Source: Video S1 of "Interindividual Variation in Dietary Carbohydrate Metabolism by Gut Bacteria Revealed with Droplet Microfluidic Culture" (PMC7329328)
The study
The authors develop MicDrop, a method that randomly encapsulates bacteria from a mixed community in picoliter droplets of medium surrounded by fluorinated oil and surfactant. Cells are diluted before loading, aiming for most loaded droplets to start with a single cell. The droplets are incubated, and growth is later measured by DNA methods.

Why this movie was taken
It is part of the first feasibility checks of the platform, looking directly at bacteria inside droplets made from a mixed community. The text cites it beside a still figure of an artificial community of five facultative gut anaerobes (Streptococcus agalactiae, Staphylococcus haemolyticus, Enterococcus faecalis, Enterobacter cloacae and Escherichia coli); the movie is probably the same kind of sample, but its caption does not say so. Single grayscale transmitted-light view, with no fluorescent marker mentioned; the exact optical mode is not stated. The oil was allowed to partly evaporate to flatten the droplets into the focal plane, which makes them hexagonal. Scale bar 50 µm. Culture age, frame interval and duration are not stated.

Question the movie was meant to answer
What do the contents of individual droplets look like, and do the bacteria in them move?

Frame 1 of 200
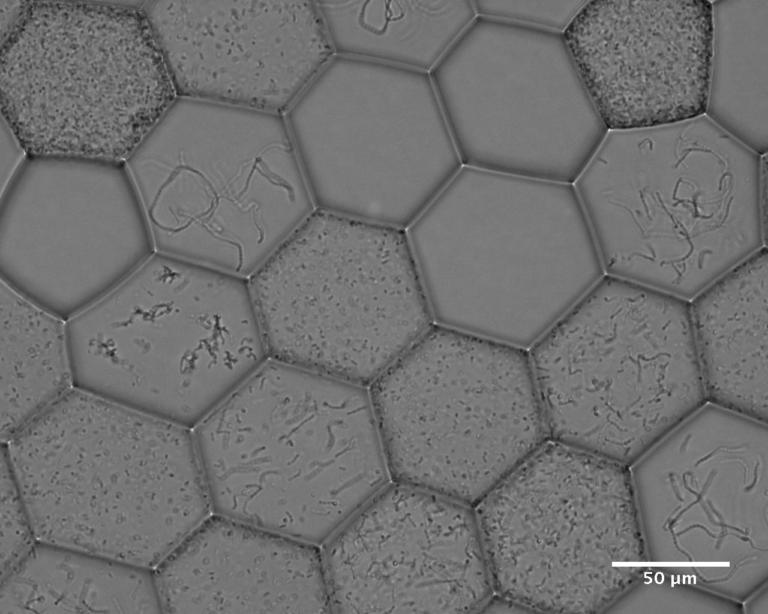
Each droplet is a sealed, picoliter culture vessel: bacteria divide inside medium, while the surrounding fluorinated oil and surfactant keep neighbouring populations apart. Cells were diluted before loading, so many droplets should receive none and most loaded ones a single founder, whose descendants then share its way of dividing and separating. Several droplets here are clear, as expected if they received no cell, although a founder that failed to grow would look much the same.

The loaded droplets have already grown; a founder or two could not account for so many cells. Their populations differ sharply from droplet to droplet but look fairly uniform within each. Some hold dispersed small cells, from sparse to nearly filling the droplet. Others hold long, looping strands, where daughters probably stay attached end to end, as streptococci do in chains, though undivided filamentous rods are possible. Another holds compact, branching clumps, suggesting sister cells that stick together, and others contain short strands or rods. Form alone cannot assign species, and the density differences could reflect growth rate, lag or final yield.

The movie will test whether these cells move. Flagellated rods such as E. coli and Enterobacter can swim, whereas the three Gram-positive species are typically non-motile and should only jiggle or drift. One frame cannot yet separate them.

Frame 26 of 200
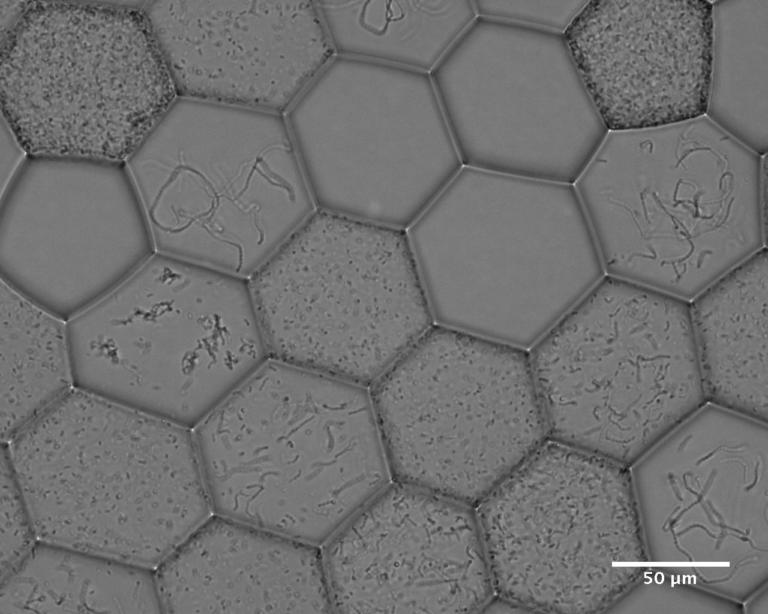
The populations are now separating by how freely their cells move, and some dispersed cells are swimming. In the sparse droplets most cells only jiggle, but a minority travel along nearly straight paths; one covers about 18 µm between frames 1 and 26, when a jostled neighbour would wander only 1–2 µm. These travellers head in different directions past neighbours that stay behind, so a flow of medium cannot carry them. Flagella are the probable motor, as in E. coli and Enterobacter.

In the two most crowded droplets of tiny cells, the pattern is lost within about three frames, against ten or more in the sparse droplets. Crowding alone does not explain that, because a droplet packed with short strands rearranges far more slowly. Many of the crowded cells are probably swimming, though they cannot be followed one by one.

The long looping strands keep almost the same shape and place, and the branching clumps hold together with only slight shifts. Thermal jostling moves such large bodies little because they meet more drag, and they may also be pinned against the flattened droplet's surfaces. No droplet visibly gains cells and the clear ones stay clear, so the interval is probably short compared with a division cycle.

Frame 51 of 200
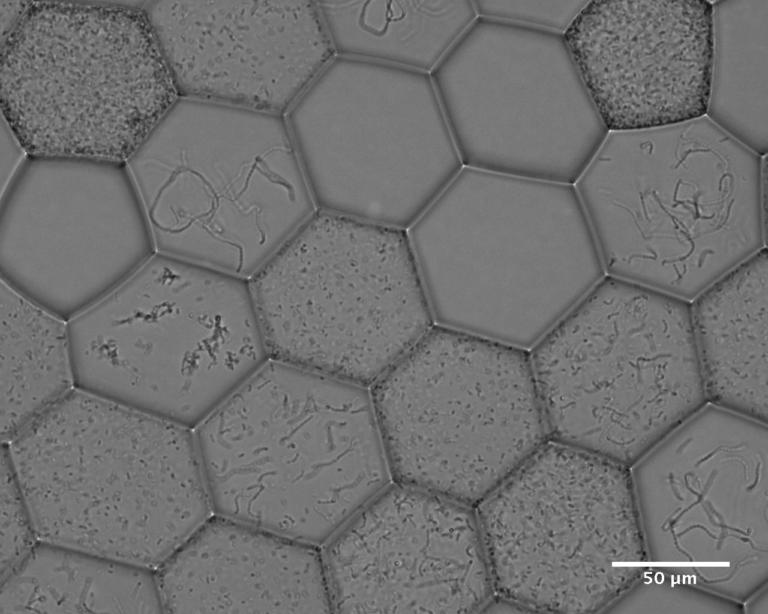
The same mobility pattern persists, with no sign of slowing or of cells gathering in one direction. Swimmers keep crossing the sparse droplets: one single cell travels about 15 µm between frames 28 and 50, at roughly 0.7 µm per frame, while most cells beside it only jostle. The intermediate droplet is informative. Its short strands shift and turn enough to form a new arrangement, yet most remain recognisable, and nothing in it follows a directed path. Its strands are therefore probably suspended and jostled rather than fixed to a surface, and their cells are probably non-motile. Two processes thus set the movement: swimming in some single cells, and thermal jostling opposed by drag in everything else.

In the crowded droplets, cells also form a dense, grainy rim that lasts through the interval, whereas the clear droplets have smooth edges. Swimming rods tend to accumulate along surfaces, E. coli especially (PMC12423643), so swimmers could help build this rim at the medium–oil interface. The curved edge could also make a suspended population look denser there. Growth is still not apparent in any droplet.

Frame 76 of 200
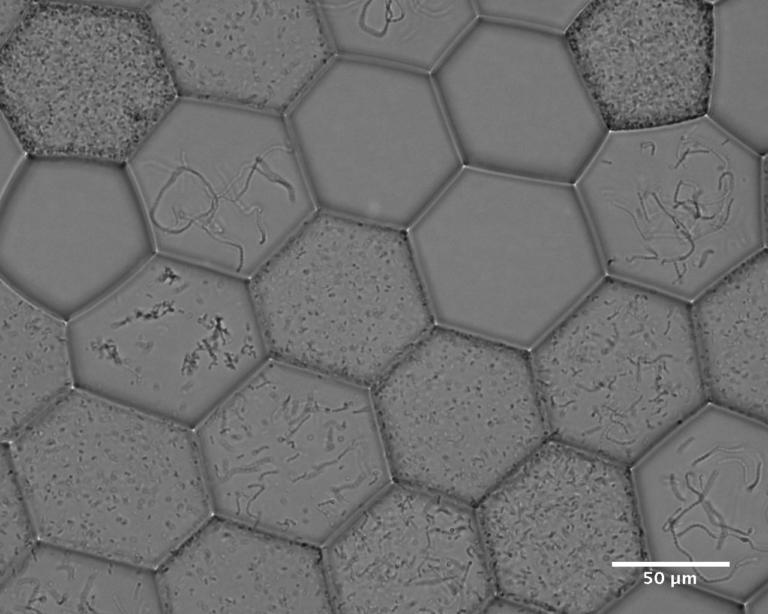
The populations keep their established behaviour: swimmers run through the sparse droplets, their neighbours jostle, and long strands and branching clumps barely move. In one sparse droplet a single cell covers nearly 12 µm in the 12 frames from frame 58, passing others that stay near their places. The clump-bearing droplet gives a useful contrast. Small free cells or fragments around its clumps jiggle and change position, but none runs along a directed path, so this population is probably non-motile. The clumps keep their branching outlines in the same medium, so a thicker medium is unlikely to be what holds them still. Their greater drag, or contact with the droplet's surfaces, remains the better explanation.

In one of the most crowded droplets, a darker patch near the border varies in shape and strength but remains recognisable. Cells may be loosely aggregating or lingering at the interface there, although cells overlapping in depth could look similar. Since it was already faintly present and does not grow steadily, it is not evidence of directed gathering. No droplet visibly gains biomass.

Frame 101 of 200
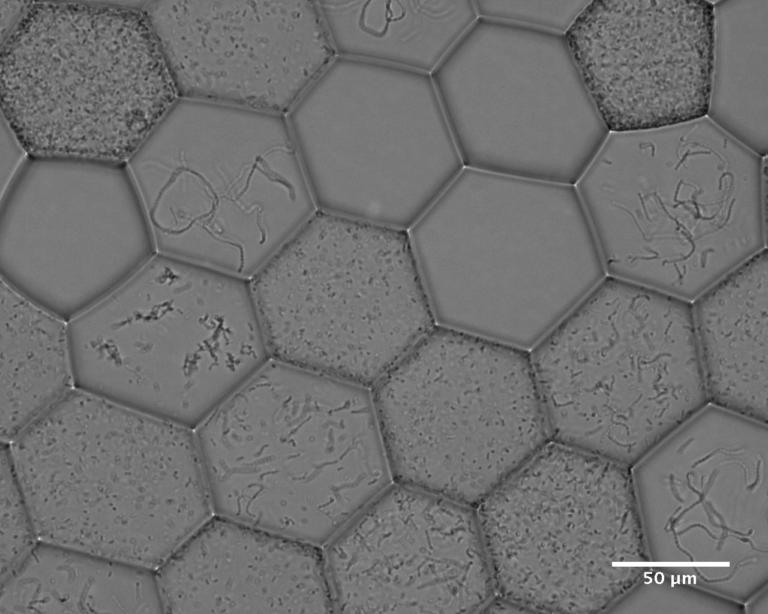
Swimmers and strands now prove to share a droplet, halfway through the movie. In one droplet of short strands, a single cell sets off at about frame 89 and crosses between strands that hardly shift. Cells of a non-motile chain should not swim when they break loose, so this droplet probably received two founders of different kinds. In a sparse droplet another swimmer runs almost straight for about 18 µm, from frame 80 until it reaches the rim.

Among the long strands, parts stay sharp while others remain blurred, so they probably extend through the droplet's depth. In one of these droplets a short loose strand swings round near the border while the long ones only flex. The medium there is therefore fluid, and length, or contact at a few points, is what holds the long strands.

The darker patch in the crowded droplet stays beside the same stretch of border while the surrounding cells reshuffle, and it now looks rounded. Chance overlap of freely mixing cells should disperse, so a loose aggregate, perhaps held at the interface, has become the likelier explanation. It has not clearly grown, so there is still no sign of cells being recruited. No droplet visibly gains biomass, and clear droplets remain clear.

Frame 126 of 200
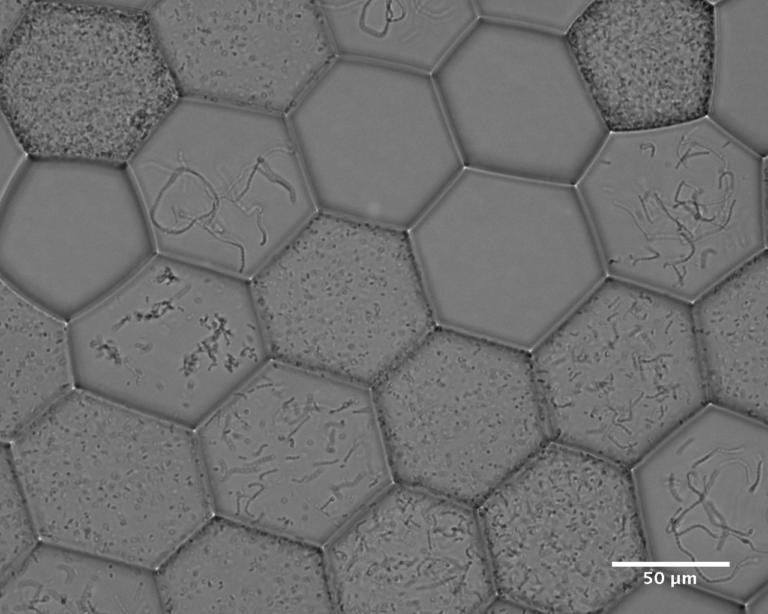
The bacteria keep the same two kinds of movement, with no visible gain in biomass. Among the single cells, one swimmer in a sparse droplet sets off at about frame 108, bends sharply once and then runs on along a new line. Such a turn is what a flagellated rod makes when it tumbles, though a glancing contact could also deflect it. Most of its neighbours only jostle. The long strands hold their loops and bends almost unchanged, and the branching clumps shift or tilt slightly without dispersing, so the bonds between their cells outlast the jostling around them.

The patch in the crowded droplet behaves less like a firm body than it did before. It loses its rounded outline, sharpens again, nearly fades, then returns as an irregular dark area beside the same border. A loose aggregate that turns or moves through the droplet's depth could do this, as could cells briefly crowding at the curved interface. Its recurrence in one place still favours some local retention, but there is no steady recruitment or dispersal.

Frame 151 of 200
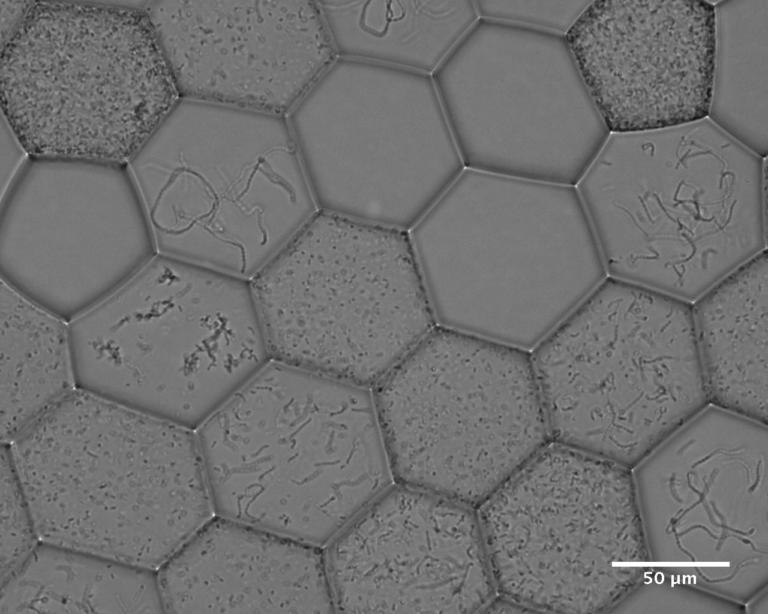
The swimmers keep running while the larger multicellular forms stay put, so the contrast in mobility has now lasted three quarters of the movie without visible growth. The cell that turned in the sparse droplet continues on its new line until about frame 146, by which point it has come some 30 µm from its start, more than a third of the droplet's width. Random jostling over the same frames moves its neighbours only a few micrometres at most. In the droplets with long strands, loops and crossings persist with only small bends and shifts, which fits flexible chains (or filaments) jostled by the medium but restrained by drag or a few contacts. In one of these droplets, two strands that lay overlapped have drawn slightly apart.

The patch in the crowded droplet is more persistent this time. It changes outline and contrast but stays recognisable throughout, shifting only slightly along the same border as the surrounding cells reshuffle. That strengthens the case for a loose aggregate that turns or moves in depth, and weakens the alternative of chance, momentary crowding at the interface. Its failure to enlarge steadily still argues against recruitment.

Free fragments around the branching clumps continue to shift, but none runs along a directed path.

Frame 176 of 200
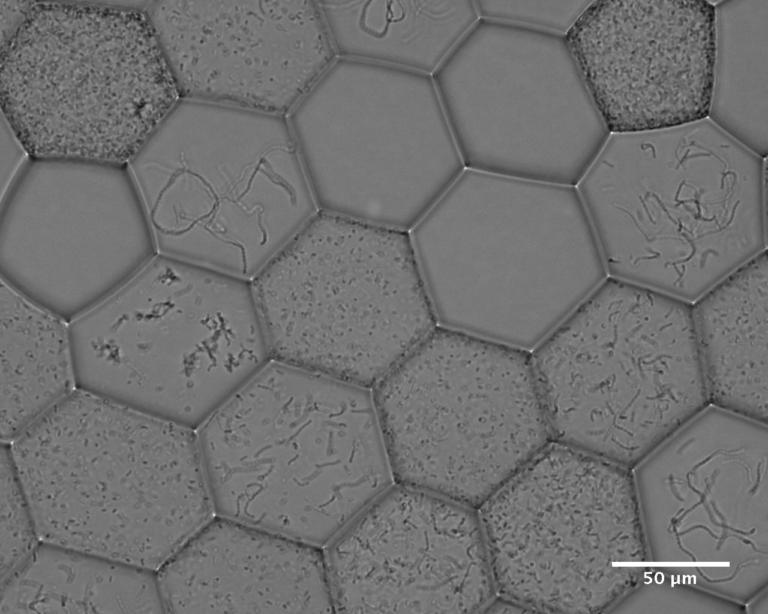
Swimmers keep crossing the suspended populations, and the cells in the crowded droplet's dark patch now behave most like a small, cohesive aggregate. In a sparse droplet one rod travels about 15 µm in a straight line from frame 162 to 176, with its long axis mostly along its path, as a cell driven by flagella would. The patch stays beside the same border through the whole interval, softening and then sharpening into a compact, irregular body with short projections, while the cells around it reshuffle. A loose clump turning or shifting in depth would probably look like this. It ends no clearly larger, so recruitment is still unsupported, and what holds it near the interface is unknown.

The intermediate droplet shows the size effect within a single medium, and without swimmers to confuse it. Several of its longer strands stay near their earlier places, bending or tilting, while shorter pieces around them rearrange more. This fits drag increasing with length, though surface contact could also restrain the longer strands.

The long looping strands and branching clumps keep their form, and no droplet visibly gains biomass.

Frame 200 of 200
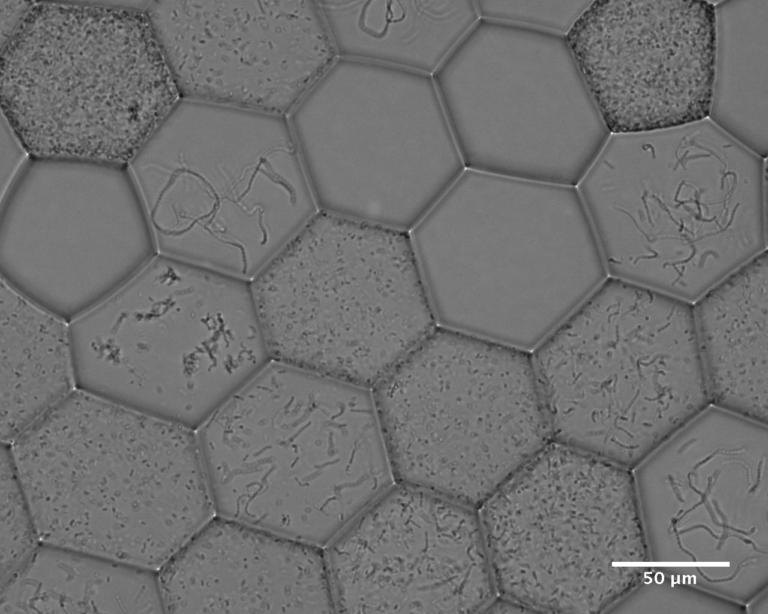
The droplets end as they began, as separate populations whose movement depends on whether their cells swim and how they are joined. A swimmer in a sparse droplet still covers nearly 19 µm from frame 178 to the end, while most dispersed cells around it jostle. Short strands turn among one another, the long strands keep their loops and the branching clumps keep their outlines. The likely aggregate in the crowded droplet stays beside the same border, but its projections soften and it ends narrower and more compact. Turning or a shift in depth would explain this, though shedding of a few cells is possible; it is not gaining cells.

So the movie's answer is that bacteria do move inside droplets, and that a minority of the dispersed cells swim. Directed runs appear in every droplet of sparse single cells, but not among the branching clumps or in the intermediate droplet of strands. No droplet visibly gains biomass, and clear droplets remain clear, with no visible exchange of cells across borders. That fits intact compartments over this interval, but clear droplets could still hold a founder that did not grow.

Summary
Each droplet is a closed culture in which the descendants of one or a few founders share medium but stay apart from their neighbours. At frame 1 the loaded droplets had already grown into distinct forms: dispersed cells, short strands, long looping strands, or branching clumps. How daughters separate after division probably sets these forms. Movement then depends on two things. A minority of the single cells in every sparse droplet swim, running straight for 10–30 µm at roughly 0.7 µm per frame in different directions, while most neighbours only jostle. Everything else moves by thermal jostling opposed by drag: short strands turn and shift, long strands only flex and clumps tilt slightly, with surface contact possibly restraining the largest forms. In one crowded droplet a dark patch, rounded at frame 101, persisted beside the same border from frame 151 to 200, probably as a loose aggregate. No droplet visibly gained biomass and no cells visibly crossed between droplets. The frame interval is not stated, but if the swimmers move at speeds like those of E. coli, about 23 µm/s in one study (PMC12423643), the movie probably spans only seconds to tens of seconds, far less than a division cycle.

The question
The movie answers this. It clearly shows what droplets contain: some look empty, and others hold populations that differ between droplets but are mostly uniform within each (frame 1). It also shows that bacteria move, and that some swim. Single cells can be followed on directed paths past neighbours that stay behind, for example from frames 1 to 26, 80 to 101, 108 to 146 and 178 to 200. A shared flow cannot explain this, because nearby cells do not move together, and random jostling rarely gives such straight paths. No directed runs were found among the branching clumps or in the intermediate droplet of strands. If the sample is the five-species community, the swimmers are probably E. coli or Enterobacter, but species cannot be assigned from form or motion alone. Nor can single founders be confirmed or clear droplets be proved free of cells.

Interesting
1. Two crowded droplets of tiny cells lose their pattern within about three frames, several times faster than sparse droplets or one packed with short strands. Most of their cells may be swimming and stirring one another, or they may be unusually small. Confidence is high in the difference and moderate that swimming causes it. Faster imaging, with and without a flagellar motor inhibitor, would test this.

2. In one droplet of short strands, a few single cells swim between strands that hardly move (clearest from frame 89 to 113). Two founders of different kinds probably shared this droplet, which matters for a method that aims at one founder each. Confidence is high that both forms are present and moderate that they are two strains. Strain-specific FISH on single droplets would settle it.

3. A likely aggregate stays beside one border of a crowded droplet, clearest at frames 151 and 176, while surrounding cells reshuffle. Crowded droplets also have a grainy rim. Cells may stick together or adsorb at the medium–oil interface, swimmers may accumulate along it, or curvature may exaggerate density there. Confidence is moderate that the patch is cohesive and low about the cause. Confocal imaging of stained cells in unflattened droplets, with different surfactants, would separate these.

